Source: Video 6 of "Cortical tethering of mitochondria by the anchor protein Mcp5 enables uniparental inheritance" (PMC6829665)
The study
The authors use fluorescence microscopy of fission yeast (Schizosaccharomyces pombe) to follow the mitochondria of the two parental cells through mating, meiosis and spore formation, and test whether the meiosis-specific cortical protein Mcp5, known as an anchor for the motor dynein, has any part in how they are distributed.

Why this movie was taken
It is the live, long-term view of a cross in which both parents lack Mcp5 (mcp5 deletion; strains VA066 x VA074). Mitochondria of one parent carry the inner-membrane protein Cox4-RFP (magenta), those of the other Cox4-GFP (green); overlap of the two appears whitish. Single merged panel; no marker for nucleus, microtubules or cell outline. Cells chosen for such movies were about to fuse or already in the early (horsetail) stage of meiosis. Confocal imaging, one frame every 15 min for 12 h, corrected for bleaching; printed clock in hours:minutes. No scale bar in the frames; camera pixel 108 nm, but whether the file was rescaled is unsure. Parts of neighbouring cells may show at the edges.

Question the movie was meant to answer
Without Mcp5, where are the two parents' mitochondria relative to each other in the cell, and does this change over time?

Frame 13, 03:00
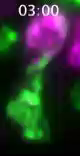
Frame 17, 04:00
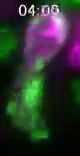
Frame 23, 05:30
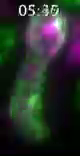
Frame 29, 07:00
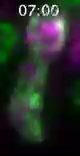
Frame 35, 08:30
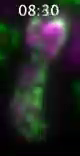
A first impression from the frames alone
The two parents' markers may cross on opposite sides of the zygote. Seen: GFP-marked signal crosses along one side of the neck (strand at 03:00, strip from 07:30) and continues along that flank of the RFP half. RFP signal sits on the other side of the neck (patch from 04:45). In the GFP half it is most evident along that same opposite flank (06:00 to 12:00), while the bright GFP bodies keep to the first side. Inference: this looks like two lateral lanes with exchange in opposite directions, perhaps set by oppositely placed microtubule bundles or by a nucleus filling the middle of the neck. The notes describe the pieces but not this left-right organisation of the whole zygote. It is a single zygote in what may be a single plane.

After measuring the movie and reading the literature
Two-lane mitochondrial exchange is not supported in yeast
In one mating fission yeast pair lacking Mcp5, the two parents' mitochondrial labels lean to opposite sides of a short stretch of the neck for hours, but away from the neck they do not form two separate lanes, and no second cell could be tested for it.

What is missing comes first. The claim needs crossing sides counted over several zygotes, in 3D, with tubulin and nuclear markers. None of that exists here: one two-colour mcp5-deleted time-lapse, one zygote, and about seven real time points, because the file refreshes properly only every sixth frame.

When fission yeast mate, each parent's mitochondria normally stay in their own half; without Mcp5 they mix. The reader saw green cross on the right of the neck and red on the left, and proposed two opposite lanes through the whole cell.

In the neck the observation largely holds. GFP leans right at 6 of 7 time points (from 04:30) in every analysis setting. RFP leans left at 4 of 4 from 07:30, though mildly and with its maximum in the centre; earlier it is central. This covers about ten image rows.

Beyond the neck it weakens. In the RFP half the right GFP rim is brighter near the top at 7 of 7 time points, which favours the reader; but a second left or central GFP strand is there at 6 of 7 and is the brighter one in the lower band at 4 of 7. My own first statement, that both rims rose equally, failed a background check and is withdrawn. In the GFP half RFP fills the width, and its left lean nearly vanishes without bleed-through correction.

Other movies give no repeat. In the Video 5 horsetail zygote, markers leaned oppositely in 1 of 24 cross-sections, and profiles correlate at 0.98-0.99. That cell was already mixed, so an earlier lane is not excluded. In Video 8, GFP occupied two positions across the junction at 7 of 9 time points, without the second colour.

I infer uneven mixing. A GFP body already lay at the right edge of the neck before mixing, bright GFP bodies stay on that side, and RFP spreads more evenly, so the merge looks two-sided. A uniform camera shift does not fit. Microtubules and nucleus as causes are untested in this mutant; the paper shows mitochondria detached from microtubules only in Mcp5-positive zygotes.

Fig. 3 E shows this cell as a maximum projection and the text reports complete mixing in most of 13 time-lapse cells. Profiles average across the cell's width, so sidedness is not reported. The nearest opened paper is the source itself; only the neck lean in one zygote is left over.

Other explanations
1. Real local side-by-side passage in the neck, or two whole-zygote lanes. For: neck leans and brighter right GFP rim. Against: second left/central GFP strand in the RFP half at 6 of 7, near-even RFP in the GFP half, 1 of 24 sections opposite in Video 5. About 7% for local passage that is organised rather than accidental; about 2% for whole-zygote lanes.
2. Microtubule bundles set the sides. Untested: no tubulin marker here. Against, in Mcp5-positive zygotes only: mitochondria detached from microtubules (Fig. 1 A, Fig. S2 B) and segregation unaffected by loss of Mmb1 (Fig. S2 C, D). For: Fig. 1 A does show a microtubule bundle through the junction. About 2%.
3. A nucleus in the neck pushes mitochondria aside. Untested: no nuclear marker. For: Fig. 1 B and Fig. 6 A show a nucleus in the junction in other crosses, and Video 8 has split strands. Against: it predicts both markers on both sides, not a central RFP maximum. About 3%.
4. Camera misregistration: a uniform shift predicts one sign everywhere, but in the RFP half RFP leans right of GFP in most bands, and the reverse in the GFP half. About 2%.
5. Bleed-through correction and compression: about 2% as the whole cause. They enlarge the RFP left lean but do not make the GFP strip.

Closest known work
PMC6829665 (source, opened): nearest; same zygote, same exchange in both directions along the long axis. Left over as new: only the left-right lean in the neck, 1 zygote. PMC8129777 (opened): S. pombe natural-isolate crosses; mtDNA can recombine and mix; genetics only, nothing on position in the neck. PMC4457142 (abstract only): microtubules distribute fission yeast mitochondria without motors; not zygotes. PMC10783438 (abstract only): mitochondrial membrane compartments at the budding yeast bud neck; different structure. Six searches found no paper on opposite-side crossing; the search sees open papers' titles and abstracts only.

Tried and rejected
My first claim that GFP rises equally on both rims of the RFP half used fixed columns. After local background subtraction the left gain remains only at 04:30 and 06:00 (26 and 29) and is about zero later, because the left columns carry neighbour glow; I replaced it by full profiles. Raw G-M centroids: dominated by neighbours. Self-fitted G+M outline: can force the two indices apart, so a fixed late-frame outline and no-unmixing were added. 37 frames as independent: rejected. RFP in the GFP half as bleed-through only: rejected, red/green ratio rises from 0.19 to 0.6-0.68.

